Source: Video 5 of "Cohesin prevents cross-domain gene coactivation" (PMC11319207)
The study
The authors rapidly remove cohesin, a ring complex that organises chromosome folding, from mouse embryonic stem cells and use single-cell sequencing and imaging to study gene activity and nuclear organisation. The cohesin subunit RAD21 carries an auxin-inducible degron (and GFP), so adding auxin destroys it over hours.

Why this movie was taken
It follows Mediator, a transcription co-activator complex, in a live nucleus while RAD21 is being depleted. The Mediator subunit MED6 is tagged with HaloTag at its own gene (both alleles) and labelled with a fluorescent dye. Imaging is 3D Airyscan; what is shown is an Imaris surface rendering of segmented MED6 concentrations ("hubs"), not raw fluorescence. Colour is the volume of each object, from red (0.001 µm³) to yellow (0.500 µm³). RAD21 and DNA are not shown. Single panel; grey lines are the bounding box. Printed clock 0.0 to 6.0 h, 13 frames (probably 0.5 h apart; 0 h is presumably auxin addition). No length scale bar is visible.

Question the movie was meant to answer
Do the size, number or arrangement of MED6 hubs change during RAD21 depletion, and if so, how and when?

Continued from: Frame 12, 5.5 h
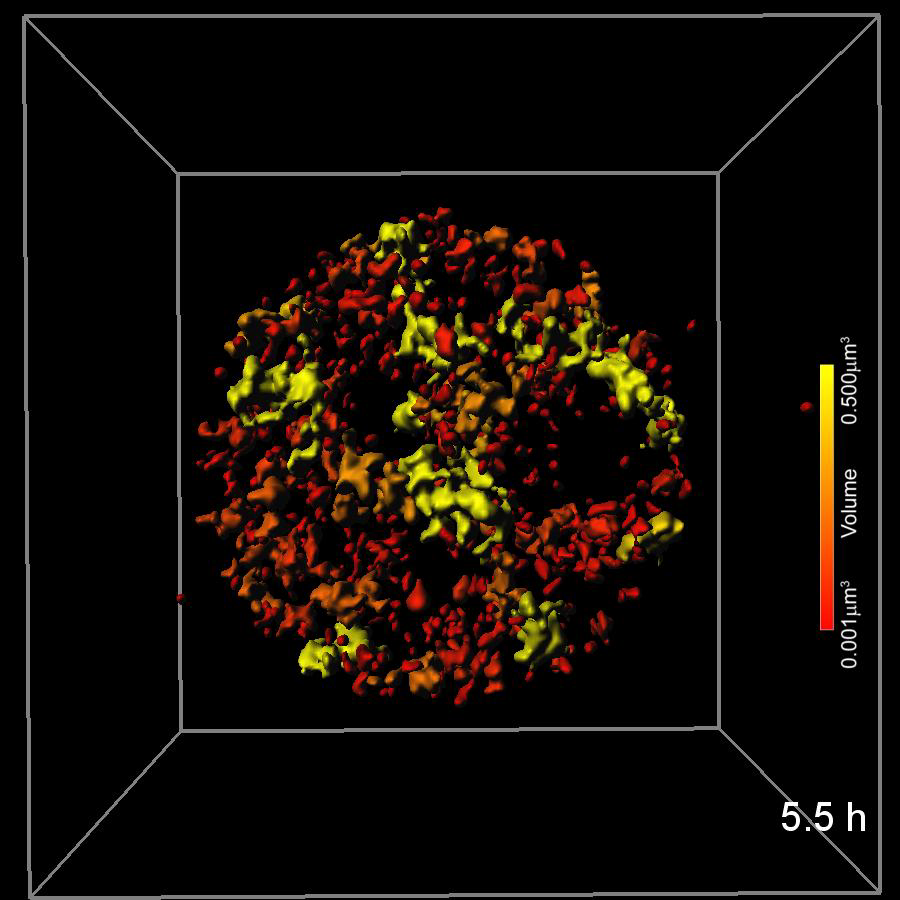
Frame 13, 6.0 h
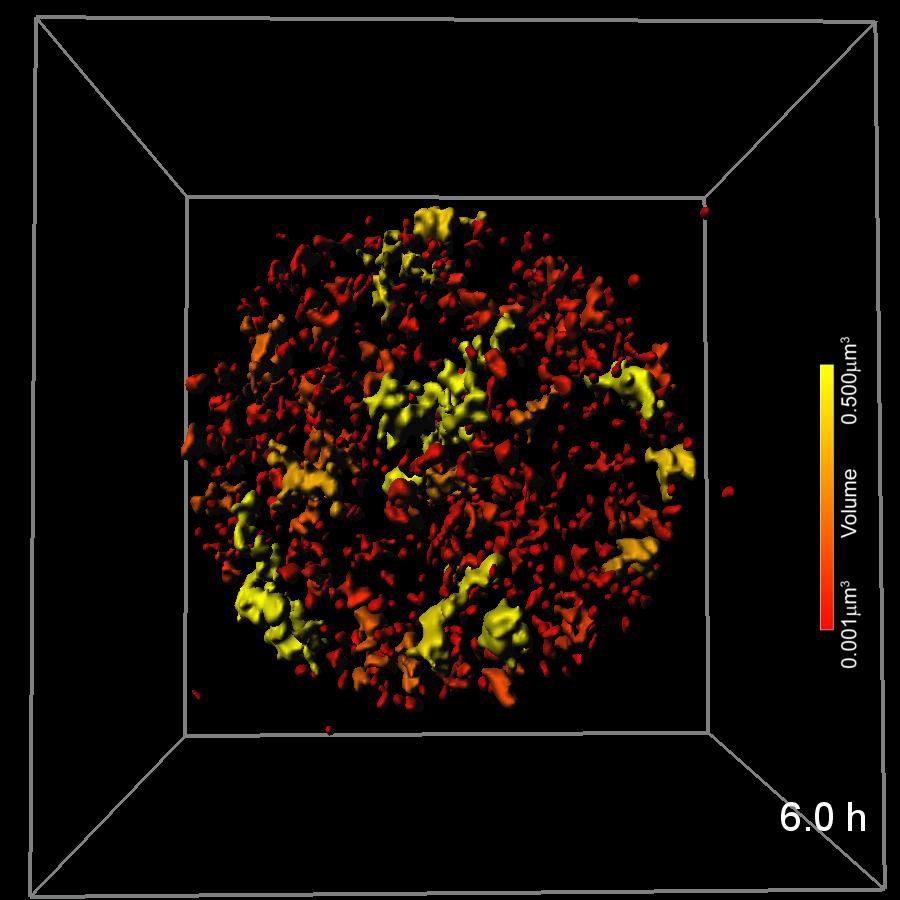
Mediator ends the movie still spread across the full range of hub sizes, but its links have changed again. A branched top-volume assembly now lies near the nuclear centre, in the corridor that held separate top-volume and intermediate pieces at 5.5 h, so links have re-formed there. The large interior domain next to it is largely replaced by small hubs, and Mediator at the far edge of the larger hub-poor space has separated into pieces. Small hubs are about a third more numerous than half an hour before, the most seen in this movie, while the total hub area hardly changes. Large and linked hubs have therefore probably come apart into smaller ones, though a threshold change could contribute.

The nucleus has not turned noticeably since 5.5 h, and its broad layout is still recognisable, so these are mostly local changes rather than the same hubs seen from another side. The larger hub-poor space is less distinct, with small hubs scattered across it; a slight tilt could place hubs in front of it, or Mediator may have entered its edge.

Across 6 h, this nucleus shows repeated rearrangement without sustained coalescence or dispersal: the large-domain share ends near a quarter, well below its peak but above the starting level. If RAD21 was depleted as expected, Mediator hubs do not require normal cohesin levels to persist. Subtler effects would need RAD21 measurements, untreated controls and more nuclei.

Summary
Mediator relays signals from enhancer-bound factors to RNA polymerase II, and in stem cells it gathers at active genes. Cohesin folds the same chromatin into loops, so RAD21 loss tests whether Mediator hubs depend on that folding. At 0 h, MED6 occupied many small hubs and about five top-volume domains, which made up about 13% of the hub area in view. That share rose to 25% by 1 h and 34% at 1.5 h, then slipped to 18% at 3.5 h. It peaked at 44% at 4.5 h and ended at 24% at 6.0 h, when small hubs were most numerous. A long interior domain formed at 2.0 h and separated at 2.5 h; another formed at 3.0 h and loosened by 3.5 h. The most extensive one, at 4.5 to 5.0 h, broke up by 5.5 h. The nucleus turned one way early and the other way between 4.0 and 5.0 h, became smaller in view near 3.0 h and grew rounder. Allowing for turning, its broad layout is recognisable from 4.0 to 5.5 h and from 4.5 to 6.0 h while links between hubs change. Reversible bridging between neighbouring active regions is the likeliest explanation, although small signal changes around the segmentation threshold could mimic it.

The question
Partly answered. Mediator hubs persist across the size range, and their arrangement changes repeatedly. Large domains are more prominent at every later time than at 0 h, but in two waves rather than a steady climb. The hubs together also cover more of the nucleus: about a fifth of its area at first and about a third from 4.0 h on, partly because the nucleus covers less area. Specks outside the nucleus, present from 0 to 1.5 h and again from 4.5 h, do not track this rise. In the study's companion movie, top-volume objects make up 10 to 17% of the hub area in a control nucleus and about 45% in a RAD21-depleted one, resembling this nucleus at 0 and 4.5 h. That supports an effect of depletion on hub joining, as does the modest increase in super-enhancer hubs found after RAD21 loss in other mouse stem cells (PMC13689515). It is one nucleus of each kind, however, and here the joined state did not last. If RAD21 was depleted as expected, hubs do not need normal cohesin levels to persist. With no RAD21 signal or untreated nucleus followed over the same hours, the movie cannot show that depletion causes the fluctuations.

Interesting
Small hubs are about three quarters more numerous at 6.0 h than at 1.5 h, although the nucleus covers a fifth less area. More sites may be recruiting Mediator, the rounding nucleus may be thicker and stack more hubs in the view, or detection may have changed. Confidence is low on which. Raw MED6 intensity, nuclear volume and a cell-cycle reporter, with untreated controls, would test this.

Large Mediator domains repeatedly thread between rounded hub-poor spaces, clearly at 3.0, 4.5 and 5.0 h. Active chromatin may be confined between nucleoli or compact heterochromatin. Confidence is moderate for the pattern, low for the identity of the spaces, the larger of which blurs by 6.0 h. Co-imaging DNA, a nucleolar marker and nuclear speckles would test it.

A compact, isolated hub near one margin at 1.5 h appears at about the same nuclear position at 2.0 h once turning is allowed for, and large hubs lie close to that position at 1.0 and 2.5 h. It could be a long-lived assembly at one gene cluster or nuclear body, or different hubs at a favoured place. The similar hub at 0 h cannot be linked to it, because the nucleus reshaped in between. Confidence is low. Imaging every few seconds, photobleaching and labelled loci would distinguish these.

